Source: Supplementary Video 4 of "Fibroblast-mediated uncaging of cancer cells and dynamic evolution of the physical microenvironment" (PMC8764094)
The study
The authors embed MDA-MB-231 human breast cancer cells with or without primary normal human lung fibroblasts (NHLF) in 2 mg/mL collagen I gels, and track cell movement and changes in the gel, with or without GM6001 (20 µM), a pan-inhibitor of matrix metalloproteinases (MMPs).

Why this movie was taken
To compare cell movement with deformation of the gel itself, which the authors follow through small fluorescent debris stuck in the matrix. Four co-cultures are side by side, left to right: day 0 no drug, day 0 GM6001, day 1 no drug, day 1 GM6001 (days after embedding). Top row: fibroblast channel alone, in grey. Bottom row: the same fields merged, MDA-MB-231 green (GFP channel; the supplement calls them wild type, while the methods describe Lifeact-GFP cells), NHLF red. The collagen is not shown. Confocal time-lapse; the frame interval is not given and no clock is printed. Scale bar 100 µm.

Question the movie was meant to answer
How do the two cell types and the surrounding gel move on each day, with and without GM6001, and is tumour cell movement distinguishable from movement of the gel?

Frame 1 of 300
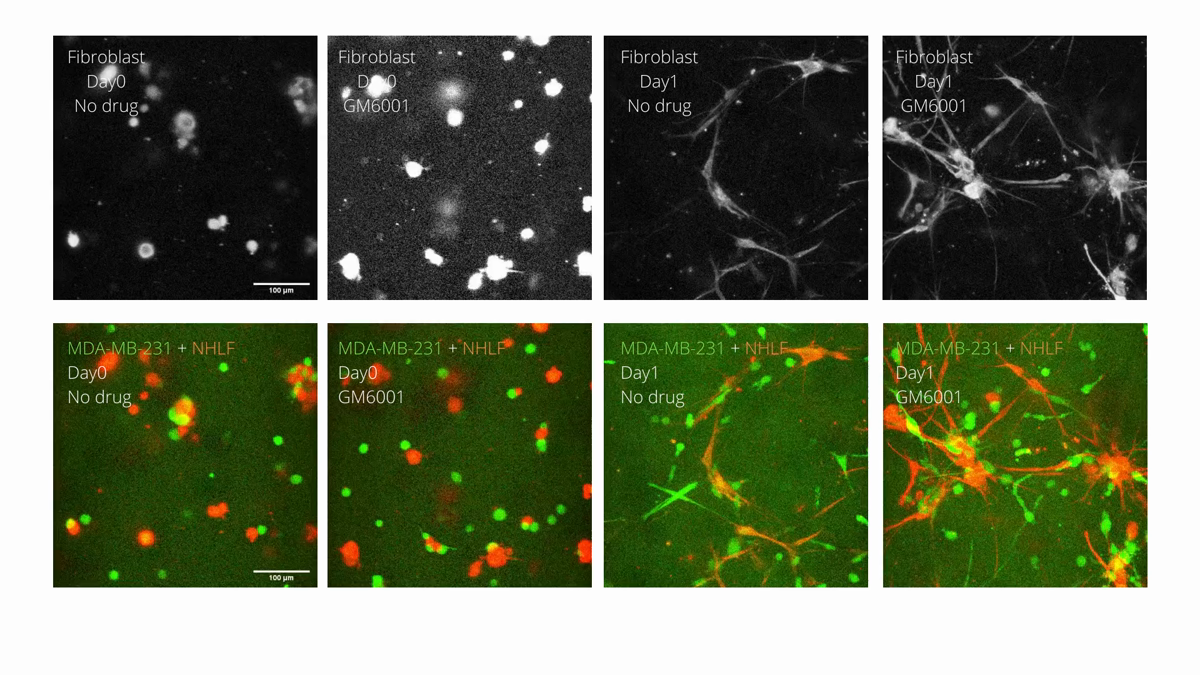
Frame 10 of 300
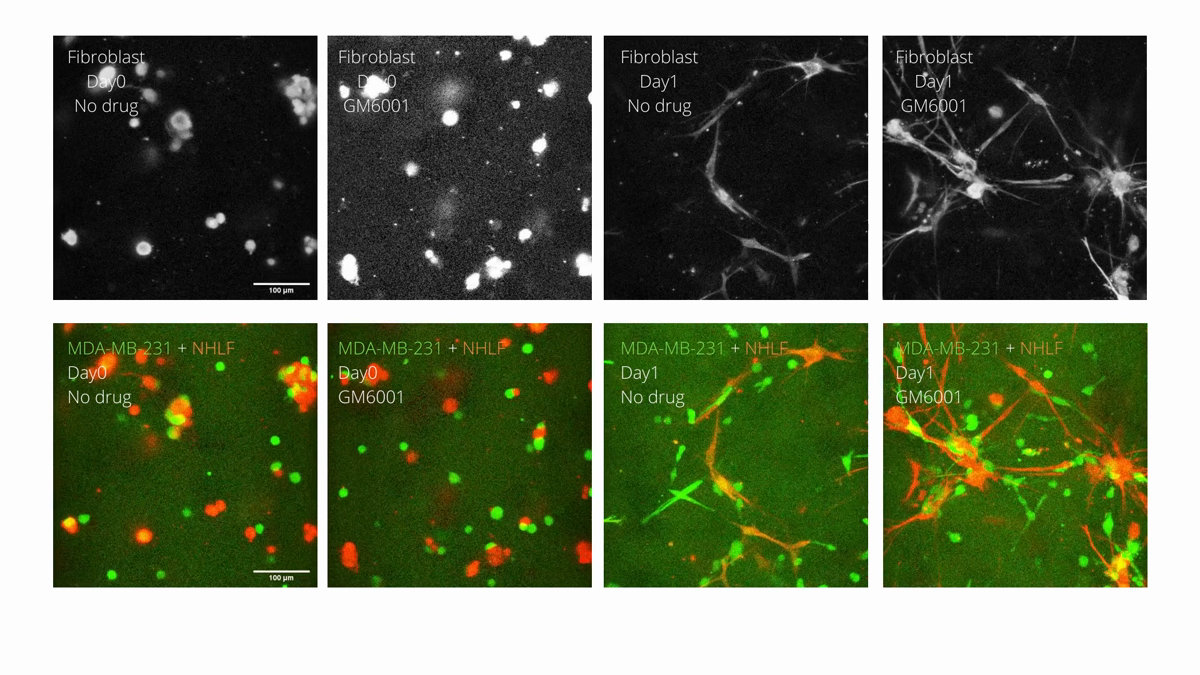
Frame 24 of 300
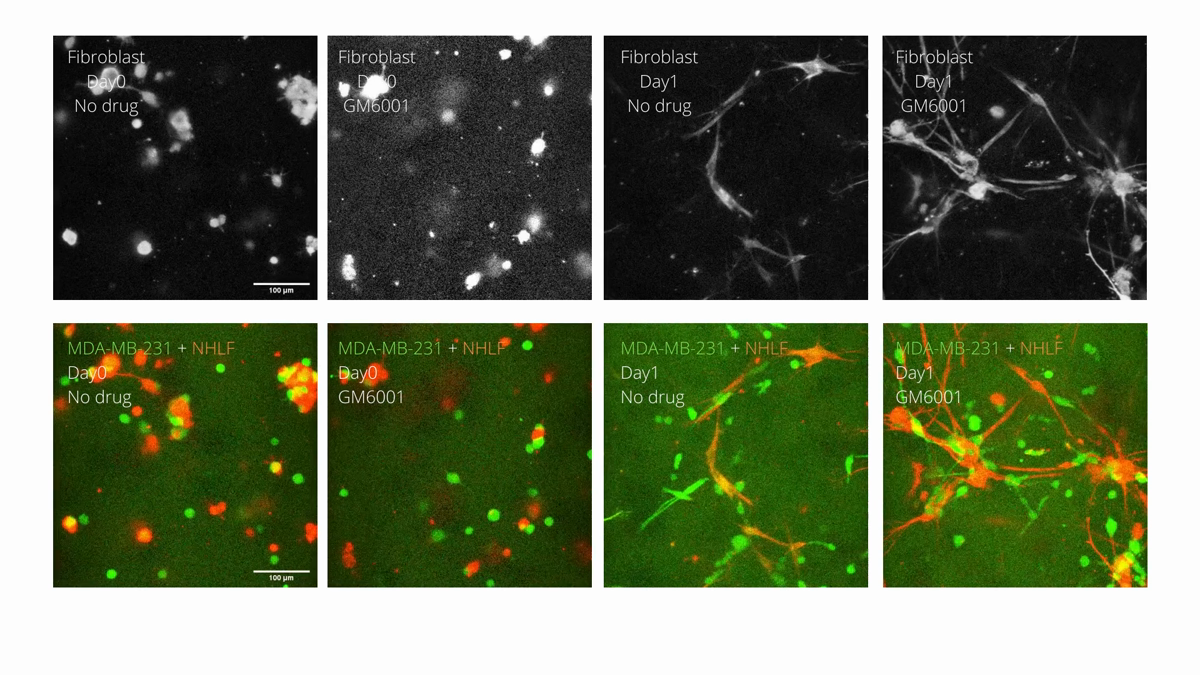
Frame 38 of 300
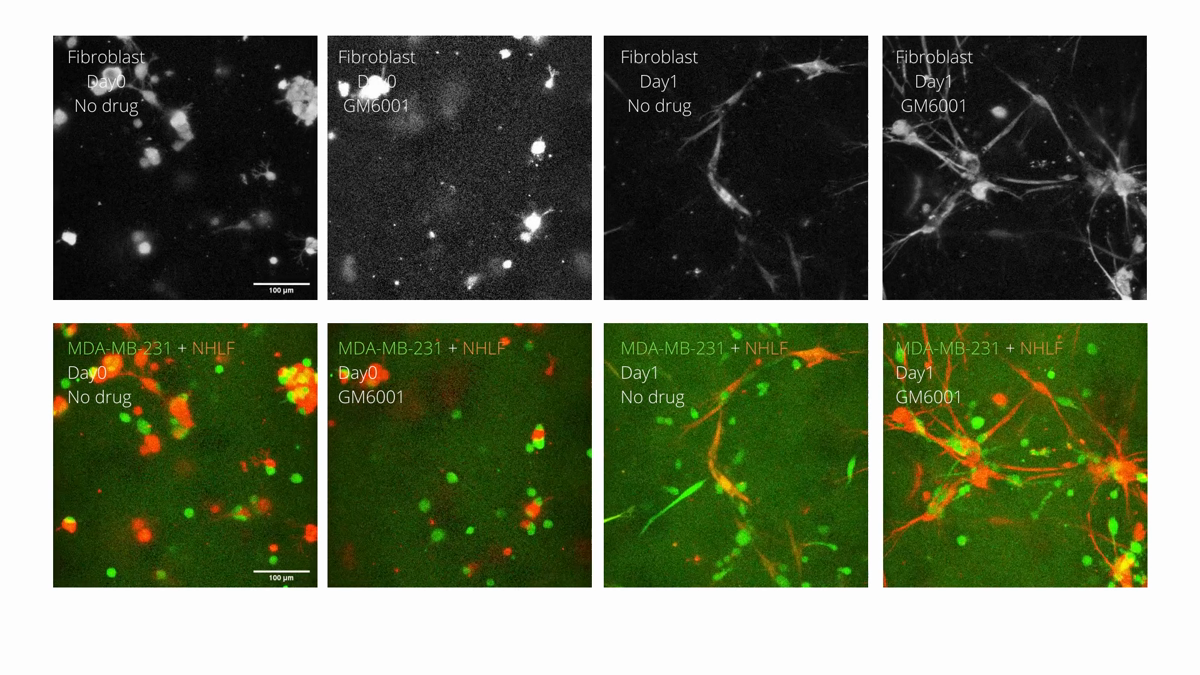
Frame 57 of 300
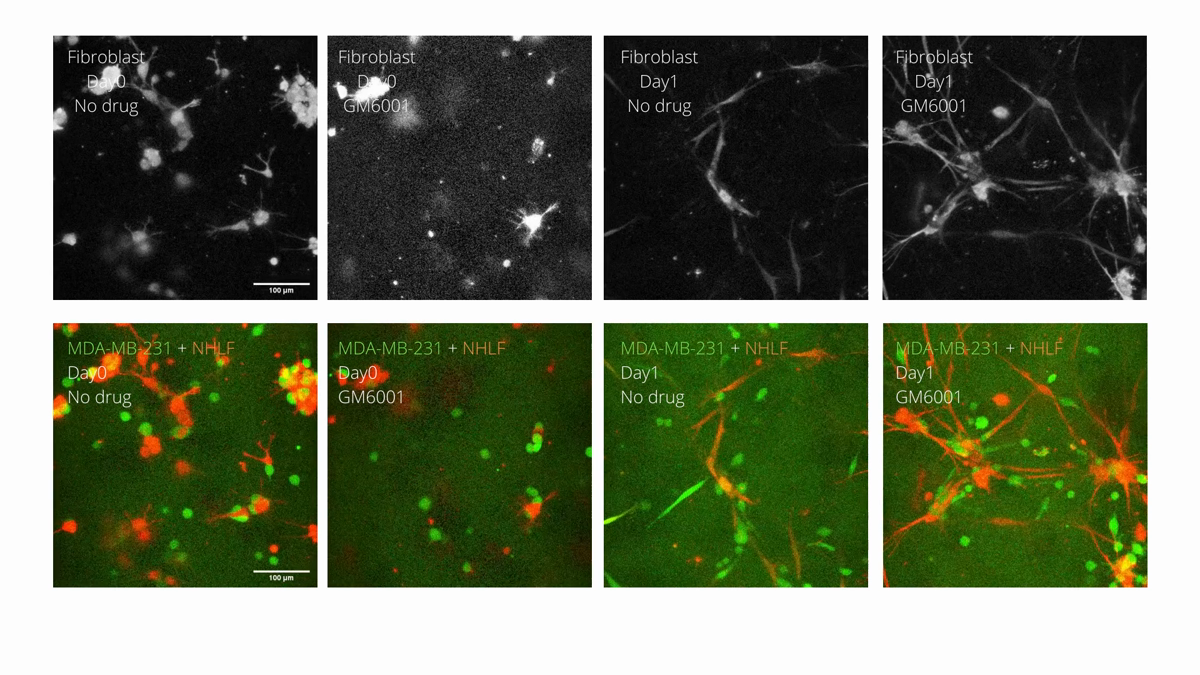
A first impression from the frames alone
Early whole-field movement in depth that stops as fibroblasts finish their first spreading. Seen: in the first ~60 frames, fibroblasts and tumour cells fade or appear together almost in place, then this turnover nearly stops after about frame 80. In-plane shift is small and shared. Fibroblasts go from round to spiked to branched over the same period. Inference: most early gel deformation may be vertical, for example compaction of a gel held at its sides, and nearly invisible to in-plane tracking. If so, tumour cells are carried passively in depth, and the blocked MMPs are not needed for it. Gel settling, warming or focus drift would look the same.

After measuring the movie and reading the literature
Early depth shift in gels, cause unresolved
In the first hours after embedding, one drug-treated culture (and a second, more weakly) shows tumour cells, fibroblasts and debris passing through the focal plane together, but the shift is already fast before the fibroblasts branch, and the movie cannot tell gel squeezing from gel settling or focus drift.

First, what could not be tested: no glass-referenced z-stack, no day 0 cell-free or tumour-only gel, and no contractility block exists among these movies. The cause of the depth shift is therefore open.

What is seen: in a freshly cast collagen gel the embedded cells do change depth early. In the day 0 GM6001 field, none of 17 first-frame green objects is tracked to frame 120, whereas 10 of 13 present at frame 80 persist another 80 frames. Debris turns over as well (9/16 surviving 20 frames at the start, 19/19 from frame 162), and image similarity rises in both channels. The untreated day 0 field shows this more weakly: its debris is stable from about frame 22 and its object survival hardly changes later. So the effect is clear in 1 of 2 day 0 fields.

The reader's timing is not confirmed. Turnover is already fast when fibroblast outlines are still rounded, and it slows while branching keeps growing to about frame 150. Some fibroblasts carry short protrusions from the start, so early pulling is not excluded. No in-plane convergence is measurable in frames 0-90 in 2 of 2 day 0 fields.

Movement of the microscope or plate is present. Separate cultures filmed in one session reach nearly the same in-plane offset in 2 of 2 day pairs, and two GM6001 fields in Video 3 drift together. That makes focus settling the leading single explanation, at about 40%, but several results oppose it. Day 1 has the larger in-plane drift and the smaller depth turnover; day 0 vertical in-plane drift comes mostly after frame 60; day 1 object survival has no early excess in either field; and debris loss differs between day 1 wells. Compaction by fibroblasts (about 30%) and passive settling of a new gel (about 22%) remain.

The source already says that day 0 contraction is strong early regardless of GM6001 and that day 0 tumour motion follows the gel; the depth component is not discussed. Its debris rule, visible in over 80% of frames, excludes what leaves the imaged depth. By eye, SI Fig 5c shows day 1 debris running right in 4 of 4 conditions, like the shared drift here; that some published 'gel contraction' is drift is an inference.

The nearest opened papers, PMC2764386 and PMC6650198, make early fibre pulling and height loss ordinary. What is left as new is a depth component in one clear field.

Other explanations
1) Vertical gel compaction by fibroblasts, MMP-independent (about 30%). For: clearest on day 0; differs between wells; short protrusions exist on some fibroblasts from frame 1; caption claims early contraction regardless of drug; in PMC2764386 fibre displacement is greatest in the first 2 h of spreading; anchored gels lose height only with cells (PMC6650198). Against: peak turnover precedes branching and slows while branching grows; no in-plane convergence in 0-90; no cell-free control; the untreated field, with more fibroblast spreading in view, turns over less.
2) Passive settling, late gelation or swelling of the new gel after 1 h gelation and medium addition (about 22%). For: day 0 larger than day 1, starts before branching, debris included. Against: cell-free anchored lattices did not compact in PMC6650198, though heights there were daily and the first hours are not excluded.
3) Active movement in depth, shape change, dimming or display (about 8%). Dimming is real (D0 GM green contrast 18.6 to 7.9) and affects tracking late, but does not bring new cells into focus. Migration and shape change contribute in the no-drug fields.

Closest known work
Nearest: PMC8764094 (source, opened): same movie, same early drug-independent gel movement, attributed to fibroblast pulling and measured in 2D. PMC2764386 (opened, passages): ocular fibroblasts in 3D collagen displace fibres most in the first 2 h, less at 6-8 h; no tumour cells, and no depth or MMP test in the passages read. PMC6650198 (opened, passages): anchored fibroblast gels lose height, cell-free ones do not, cytochalasin D relaxes them; daily timescale. Not opened, search abstracts only: PMC6478854 (fibroblast deformation fields guide macrophages), PMC11355451 (stage drift in multi-sample time-lapse). Left as new: only that the early day 0 motion has a depth component, in one clear field, cause untested.

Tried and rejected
'Stops when spreading finishes': rejected, branching keeps growing to about frame 150. In-plane contraction: no convergence in frames 0-90, 2 of 2 day 0 fields. A fibroblast-shape effect alone: rejected in D0 GM, green cells and debris turn over too. A firm artefact verdict: withdrawn, because depth turnover does not follow the in-plane drift and day 1 object survival shows no early excess. Duplicate frames: none; the day 0 panels blank at 272 and restart at 273, so frames after 271 were not used. First debris script gave no output; replaced by a persistence test with chance level 0.15-0.65. Depth in um not estimated: section thickness and projection depth unknown.

